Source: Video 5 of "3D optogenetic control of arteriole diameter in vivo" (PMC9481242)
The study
The authors express the red-shifted opsin ReaChR, which depolarises cells when lit, in the vascular mural cells (smooth muscle cells and pericytes) of mice (PDGFRβ-Cre x floxed ReaChR-mCitrine). They image cortical vessels through a cranial window by two-photon microscopy while stimulating chosen spots with a separate laser of about 1040 nm, split by a spatial light modulator.

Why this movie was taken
It is one of a pair testing the spatial precision of stimulation in the lateral plane. Video 4 shows the same field with another site stimulated. Single grey-scale panel: the vessel lumen is bright, filled with Texas Red-dextran. The red arrow marks the site stimulated here, a branch stub of a pial artery; the white arrow marks the site stimulated in Video 4, for comparison. About 75 mW total was split over three spots on the stub and three off-target spots. The image darkens briefly during the light stimulus because shutters protect the detectors. Field about 240 x 240 µm; usual imaging rate 3.75 frames per s; playback 4x real time. No clock is printed.

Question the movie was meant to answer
Does vessel diameter change after the light stimulus, and if so where and for how long?

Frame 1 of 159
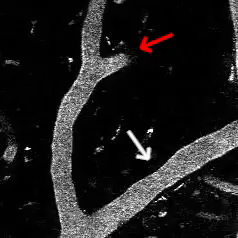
This is a pial artery on the mouse cortex, which splits into two limbs at the bottom of the field. The left limb gives off the short stub chosen for stimulation; it fades within a short distance, probably because it dives out of the focal plane as a penetrating arteriole. Texas Red-dextran fills the plasma, so we see the lumen, while the endothelium and the ring of smooth muscle around it stay dark. Smooth muscle contraction therefore has to be read from inward movement of the lumen edge.

In arteries generally, this muscle holds a partial tone set by membrane voltage: depolarisation opens voltage-gated calcium channels, and calcium drives actomyosin to shorten the circumferentially wrapped cells. Here ReaChR lets light supply the depolarisation. Because mural and endothelial cells can be electrically coupled through gap junctions, the test is whether constriction stays at the stub or spreads into the parent limb and the limb used in Video 4.

For now the artery looks at rest. The parent limb is about 20 µm wide and the stub about 15 µm. The Video 4 limb is about 24 to 26 µm wide except for a gentle waist of about 20 µm near the white arrow, which may be a patch of higher muscle tone or simply its shape. These uneven widths are the baseline against which any change must be judged.

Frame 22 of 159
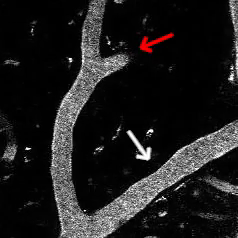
The artery's smooth muscle holds a steady tone over this interval. The stub, the limb that feeds it and the limb tested in Video 4 keep the same lumen widths, with the two limbs varying by only about 1% from image to image. The stub's faint end, where it leaves the focal plane, varies slightly but too little to count as constriction. No image is darkened by the shutters, so this is the pre-stimulus baseline.

The steadiness also says something about the opsin: the scanning beam used for imaging could in principle excite ReaChR, but any depolarisation it causes is not producing progressive constriction here. A constant small effect on resting tone would not show.

Each image is shown twice, so at the usual imaging rate this covers only about 3 s. Spontaneous vasomotion in cortical arteries often cycles near 0.1 Hz, so slow oscillations cannot be excluded yet.

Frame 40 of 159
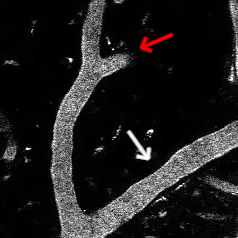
The artery's smooth muscle is still holding its resting tone. The stub, the limb feeding it and the limb used in Video 4 all keep the same lumen width within edge flicker, and no image so far is darkened by the shutters, so no stimulus has been given.

The quiet stretch now lasts about 5 s at the usual imaging rate. That is only half a cycle of the 0.1 Hz vasomotion raised earlier, so a large swing at that rate would probably have shown as steady widening or narrowing, but slower or very small oscillations remain possible. The stub's far end still varies slightly in brightness without the body of the stub narrowing. That fits noise or small depth movement where the vessel leaves the focal plane better than muscle contraction, and makes the body and mouth of the stub the safer places to judge a response.

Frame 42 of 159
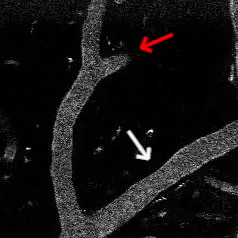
The smooth muscle around the stub is probably being depolarised now, but it has not yet visibly shortened. Texas Red signal drops together in the artery, the neighbouring vessels and the tissue specks, as expected when the shutters protect the detectors, so this is most likely the light stimulus and not dye loss or a fall in blood flow. Signal falls by about 40% in a single image, which fits shutters closed for roughly 0.1 s of that image's time. The stub, its parent limb and the limb tested in Video 4 keep their lumen widths; the stub's far end looks fainter, but in a dimmed image that cannot be read as narrowing.

A lag is expected. Channelrhodopsins generally open within milliseconds, whereas calcium entry, myosin light-chain phosphorylation and shortening against blood pressure take from a fraction of a second to seconds. Only about 0.3 s separates this image from the last one at the usual imaging rate. The unchanged outlines therefore give a reference at stimulus time, not evidence that the muscle fails to respond.

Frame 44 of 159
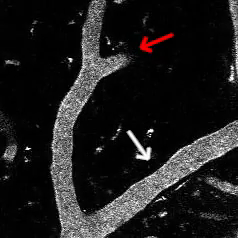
The smooth muscle around the stub has now probably been depolarised, but it still has not measurably shortened. Texas Red signal has recovered together in the artery, the neighbouring vessels and the tissue specks in the very next image, about 0.3 s later at the usual imaging rate. This supports the reading that the dimming came from the shutters, and it confines the light stimulus to a single image. The stub keeps its lumen width within noise, its far end is again distinct, and neither the parent limb nor the limb tested in Video 4 has clearly narrowed.

The muscle is therefore probably still within its contraction lag. ReaChR closes fairly slowly for a channelrhodopsin: in retinal ganglion cells its current decayed with a time constant of about 0.15 s (PMC5090658). Some channels may still be open now, but a constriction that builds over the next second or more would rest increasingly on calcium that has already entered and on the slower phosphorylation of myosin. A failed or subthreshold stimulus would look the same at this point, so the next few seconds must decide.

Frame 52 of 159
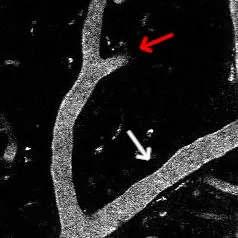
The smooth muscle around the stub is now contracting, about 1.3 s after the stimulus at the usual imaging rate. The stub's lumen began to narrow at about 0.5 s and is already near 18% narrower than before the light, from about 15 to 12 µm, with its base less affected than its outer half. Both walls have moved inward, the lower one slightly sooner and further. Paired inward movement is what ring-shaped muscle produces, whereas a shift of the tissue would carry both walls the same way.

The rapid onset leaves little time for slow signalling: depolarisation, calcium entry and myosin phosphorylation have together taken about half a second to become visible, and shortening continues after most ReaChR should have closed.

The parent limb right beside the junction narrows by about 5%, or 1 µm, so a weak effect reaches it, through gap junctions or stray light. Farther along the parent limb and in the limb tested in Video 4 the lumen changes by about 1% or less, so depolarisation has not caused appreciable constriction there.

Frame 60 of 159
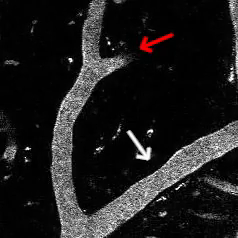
The smooth muscle around the stub holds its contraction, about 2.4 s after the stimulus at the usual imaging rate. The stub's lumen stays about 17 to 20% narrower than at rest, with both walls still drawn in, so this interval is the plateau of the constriction. The far end is shorter and fainter too, as a narrower lumen leaving the focal plane would be, although small depth changes could add to that.

With ReaChR probably closed by now, a hold like this would fit myosin staying phosphorylated until calcium is cleared and myosin phosphatase catches up. That is inference, since the movie reports only diameter.

The parent limb keeps its slight narrowing of about 5% beside the junction, while its more distant part and the limb tested in Video 4 stay within about 1% of rest. The steep fall-off along the vessel argues against strong gap-junction spread and leaves the main response in the stub.

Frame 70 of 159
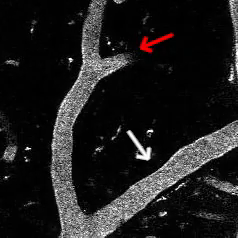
The smooth muscle around the stub is relaxing, now about 3.7 s after the stimulus at the usual imaging rate. The stub's lumen reopens from about 17% narrower than rest at the start of the interval to about 8% narrower at the end, and both walls move back outward. Its far end becomes more distinct at the same time, as expected when more plasma fills it again.

This is the reversal that a lasting tilt of the tissue would not give, so it supports active contraction followed by relaxation. Reopening within a few seconds of so brief a stimulus implies that calcium is being cleared and myosin dephosphorylated on that time scale, while blood pressure pushes the wall back out.

The parent limb beside the junction is also recovering slightly from its weak narrowing. The limb used in Video 4 still has its resting width, so depolarisation at the stub has not contracted it even after time for spread.

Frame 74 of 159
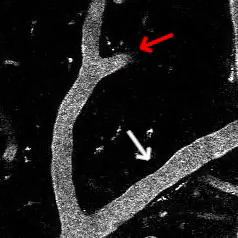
The smooth muscle around the stub has relaxed further, about 4.3 s after the stimulus at the usual imaging rate. The stub's lumen is now only about 5% narrower than at rest, and its far end is fuller and blunter, which fits plasma refilling the reopened vessel. Relaxation is thus nearly complete within about 2 s of its start, though depth movement may contribute to the look of the tip.

The limb tested in Video 4 shows small ripples along its lumen edge, but its two walls do not move inward together over any stretch, and its waist is if anything about 1% wider. The parent limb beside the junction is still about 3 to 4% narrow and has not changed in this half second. The muscle in neither limb is showing a delayed contraction, so the response remains local.

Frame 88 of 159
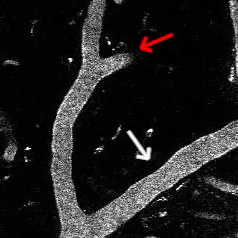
The smooth muscle around the stub has finished relaxing, about 6 s after the stimulus at the usual imaging rate. The stub's lumen is back within about 2% of its resting width, having come close to it at about 5 s, and the parent limb beside the junction has lost its slight narrowing. The constriction therefore lasted roughly 4 to 5 s from onset to recovery, which fits a short calcium rise and its clearance better than a muscle held depolarised.

The limb tested in Video 4 now begins to do the opposite. Its waist near the white arrow widens by about 6% late in this interval, mainly because the wall on the side away from the arrow moves outward, while stretches on either side stay near their resting width. The muscle there is probably losing tone over a short length. A drop in its own activity, a vasodilator signal or reduced tone unrelated to the stimulus could each do this, and one recording cannot say which.

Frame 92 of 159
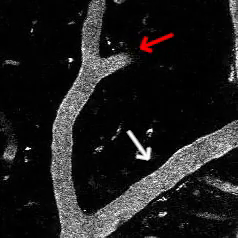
The artery's muscle at the Video 4 site is relaxing quickly, about 6.7 s after the stimulus at the usual imaging rate. In only half a second the waist near the white arrow widens from about 6% to about 10% above its resting width, and the gentle narrowing that marked it at rest is partly filled out. The far wall carries most of the movement and the bright speck lying against it is pushed outward, so the wall itself is bulging into the tissue and the focus has not merely changed.

The stub stays at its resting width, and so does the parent limb beside it. No constriction has reached the Video 4 site from the stub; what appears there is a delayed local dilation. Whether it is a consequence of the stimulus is open, because spontaneous tone changes could do the same.

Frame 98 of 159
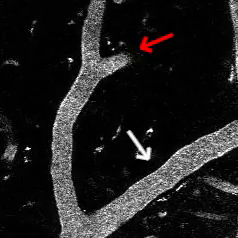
The muscle at the Video 4 site reaches its most relaxed state, about 7.5 s after the stimulus at the usual imaging rate. The lumen there is about 12% wider than at rest, roughly 2.5 µm, so the waist near the white arrow has largely disappeared. Both walls have moved outward, the far one more, and the neighbouring stretches of the same limb change by only about 2% or less. So local a change points to a few muscle cells losing tone together and not to a rise in pressure along the whole artery, which should widen it everywhere.

The stub and the parent limb beside it stay near their resting widths, with no second contraction. The stub's blunt far end is somewhat brighter than before the stimulus, which could mean slight extra filling or a small change in depth.

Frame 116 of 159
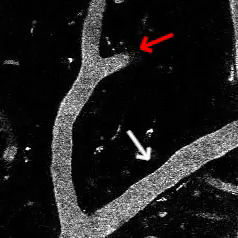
The muscle at the Video 4 site keeps much of its relaxation, now about 10 s after the stimulus at the usual imaging rate. The lumen near the white arrow eases back only from about 12% to about 9% wider than rest, so this dilation decays far more slowly than the stub's constriction did. A slow return fits muscle tone being restored gradually, but the movie does not show what first removed it.

The stub stays within about 3% of its resting width, so its muscle has neither contracted again nor dilated. Its faint end shifts only within focus-related variation. The parent limb below the junction is also near its resting width. The brief contraction at the stub and the longer, local dilation in the other limb are therefore separate in time as well as place.

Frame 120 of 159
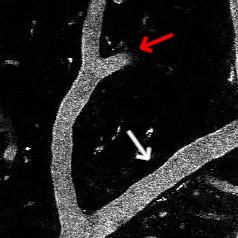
A second patch of arterial muscle starts to relax, about 10.4 s after the stimulus at the usual imaging rate. Just below the junction, the parent limb widens from slightly under its resting width to about 3% over it, because its inner wall, on the stub's side, begins to bulge outward. The change is still small, but it is confined to this stretch and its opposite wall barely moves.

The limb tested in Video 4 stays about 9% wider than at rest near the white arrow. The stub itself keeps its resting width, and the blunter look of its far end is within its usual variation. The segment now relaxing is the one that narrowed slightly during the stub's contraction, but it regained its resting width several seconds ago, so this is a new dilation and not late recovery.

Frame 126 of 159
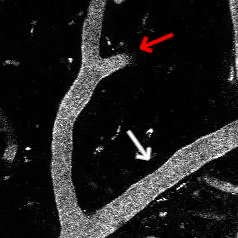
The muscle of the parent limb just below the junction relaxes clearly, about 11.2 s after the stimulus at the usual imaging rate. Its lumen goes from about 3% to about 9% wider than at rest, nearly 2 µm, in less than a second, and the inner wall now forms a short outward bulge with a corner at its lower end. The outer wall and the rest of the limb hardly move, so the loss of tone is again confined to a short length of muscle, and even to one side of the ring.

The limb tested in Video 4 stays about 9% wide of rest near the white arrow, and the stub keeps its resting width. Neither site shows constriction. Two separate patches have now dilated several seconds apart, which suits patchy spontaneous tone changes or a slow local vasodilator signal better than fast electrical spread.

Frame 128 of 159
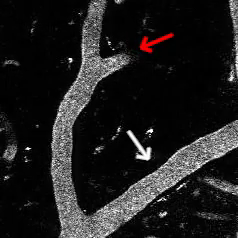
The muscle of the parent limb just below the junction reaches its most relaxed state, about 11.5 s after the stimulus at the usual imaging rate, with the lumen about 10% wider than at rest. The bulge remains on its inner wall. This is the next image after the last note, only 0.3 s later, and the change has slowed to almost nothing.

The small vessels beyond the limb tested in Video 4 show no clear change in plasma signal, so their perfusion is not visibly altered by what the artery is doing. The limb itself stays about 9% wide of rest near the white arrow, and the stub holds its resting width with no sign of a further contraction.

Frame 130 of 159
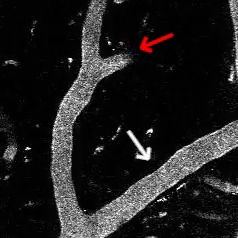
The relaxed patches of arterial muscle hold over another single image, about 11.7 s after the stimulus at the usual imaging rate. The parent limb below the junction stays about 9% wider than at rest with its inner wall bulging, and the limb tested in Video 4 stays about 9% wide near the white arrow. The stub remains at its resting width.

Nothing visible ties the two patches together. The artery between them and the stub keeps nearly its resting width, which weighs against a dilation travelling continuously along the wall, although the steps in between could be too small to see. Only 0.3 s has passed, too little to tell a plateau from the start of decline.

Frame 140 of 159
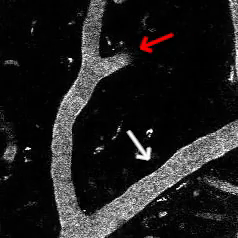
The parent limb's muscle below the junction is regaining tone, about 13 s after the stimulus at the usual imaging rate. Its widening falls from about 9% to about 6%, and the inner-wall bulge flattens. At the Video 4 site the lumen also eases back, from about 9% to about 7.5% wider than at rest.

The stub stays near its resting width, about 4% narrower at most, which is close to the image-to-image noise. Its tip varies in brightness without the body of the stub widening or narrowing with it, so this is probably depth or noise and not a new response. Both dilations are therefore reversible: the muscle in each patch can contract again without any further light.

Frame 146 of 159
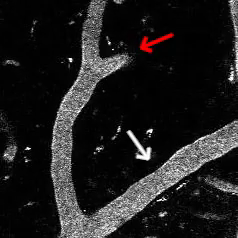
Arterial muscle keeps regaining tone in the parent limb, about 14 s after the stimulus at the usual imaging rate. The stretch below the junction is now only about 4% wider than at rest, down from about 6%, while the Video 4 site changes little at about 7%. The parent limb's dilation is thus fading faster than the older one, which supports two separate local events and not a single shared change in pressure.

The stub is about 4% narrower than at rest, within noise of its last value, and its tapering tip has varied in this way throughout. Its muscle is therefore not clearly contracting again.

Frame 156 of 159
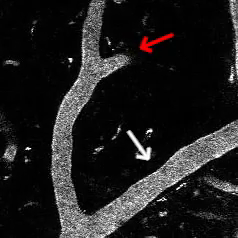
The artery is nearly back to its resting shape, about 15 s after the stimulus at the usual imaging rate. The parent limb below the junction is within about 2% of its resting width and its bulge is almost gone, while the Video 4 site is still about 4 to 5% wide. Muscle tone has therefore returned at one patch and is returning at the other.

The stub's lumen is now roughly 5 to 7% narrower than before the stimulus, a smaller and slower change than the light-evoked constriction. Farther down, the parent limb is also about 3% narrower than at the start. This may be a mild general rise in tone or slow drift in depth; with no second stimulus, there is no reason to read it as another opsin response.

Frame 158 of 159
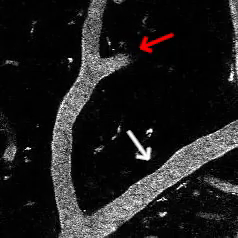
The smooth muscle shows no further clear change in this last image, about 15.5 s after the stimulus at the usual imaging rate. The parent limb below the junction is back within about 1% of its resting width, the Video 4 site is still about 4% wide, and the stub remains slightly narrower than before the light, by an amount only a little above its noise. Its ragged tip is within its usual variation.

The stub's response to light was therefore brief and local. It narrowed within about half a second, reached nearly 20%, and reopened by about 5 s, while the adjoining parent limb narrowed by only about 5% and the Video 4 limb did not constrict. The dilations that came later lie outside the stub, and one stimulus is not enough to say whether the light caused them.

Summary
Smooth muscle around this pial artery sets its lumen width, seen as Texas Red-filled plasma. Light on ReaChR should depolarise the muscle, admit calcium and drive actomyosin shortening. Times assume 3.75 images per s; each image is shown twice, so the 159 frames hold 80 images and about 21 s. For about 5 s the stub and both limbs held steady tone. One image dimmed by about 40% (frames 42 and 43), marking a stimulus of roughly 0.1 s.

The stub then contracted. Both walls moved inward from about 0.5 s, its lumen was 18 to 20% narrower (about 15 to 12 µm) between about 1 and 2.5 s, and it reopened to near its resting width by about 5 s. The parent limb beside the junction narrowed by about 5% and recovered with it.

Later, two short stretches dilated. The waist of the Video 4 limb near the white arrow widened from about 5 s, peaked about 12% above rest at 7 to 8 s and was still about 4% wide at the end. The parent limb just below the junction bulged on its inner side from about 10 s, peaked at about 10% near 11.5 s and faded by 15 s.

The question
Answered for this one stimulus. Lumen diameter falls at the stub, starting at about 0.5 s, with a trough from about 1 to 2.5 s and recovery by about 5 s. The adjoining parent limb narrows only weakly. Parts of it farther away and the Video 4 limb change by about 1% or less during the contraction, which supports lateral precision. Tissue shift is an unlikely cause: both stub walls move inward and back, the whole field shifts by less than 0.1 µm, and the same stub keeps its area within about 2% in the first seconds of Video 4, when the other limb is stimulated and constricts. The limits are a single trial, a stub that leaves the focal plane, and no opsin-negative control in this field.

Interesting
1. The 5% narrowing beside the junction could be current passing through gap junctions, stray light on the parent limb's own muscle, or mechanical pull from the contracting stub. Reviewed work reports that constriction evoked by local smooth muscle agonists often fails to spread along arterioles (PMC4074893). Low confidence in the cause. Moving the spots outward along the stub in small steps, with a smooth muscle calcium reporter, would separate these.

2. Two patches dilate 5 to 11 s after the light, without dilation of the artery between them. They may be spontaneous tone changes. They may also be delayed dilator signalling: constricted smooth muscle can provoke endothelial hyperpolarisation and nitric oxide release (PMC8861442), although the patches lie away from the stub. In Video 4 both limbs start wider, about 27 µm at the waist against 20 µm here, so the waist may have been a patch of high tone that partly let go. High confidence that the walls move, since a speck beside the Video 4 limb is pushed outward by about 1 µm; low confidence in the cause. Repeated stimulated and sham trials, with and without blocking nitric oxide synthase, would test it.

3. Bright specks lie in the tissue between the vessels and, apart from those pushed by the bulging wall, keep much the same positions. They could be perivascular or meningeal macrophages that took up dextran, autofluorescent deposits, or small vessels cut by the focal plane. Low confidence. A macrophage reporter such as CX3CR1-GFP, imaged before and after dye injection with depth stacks, would tell them apart.

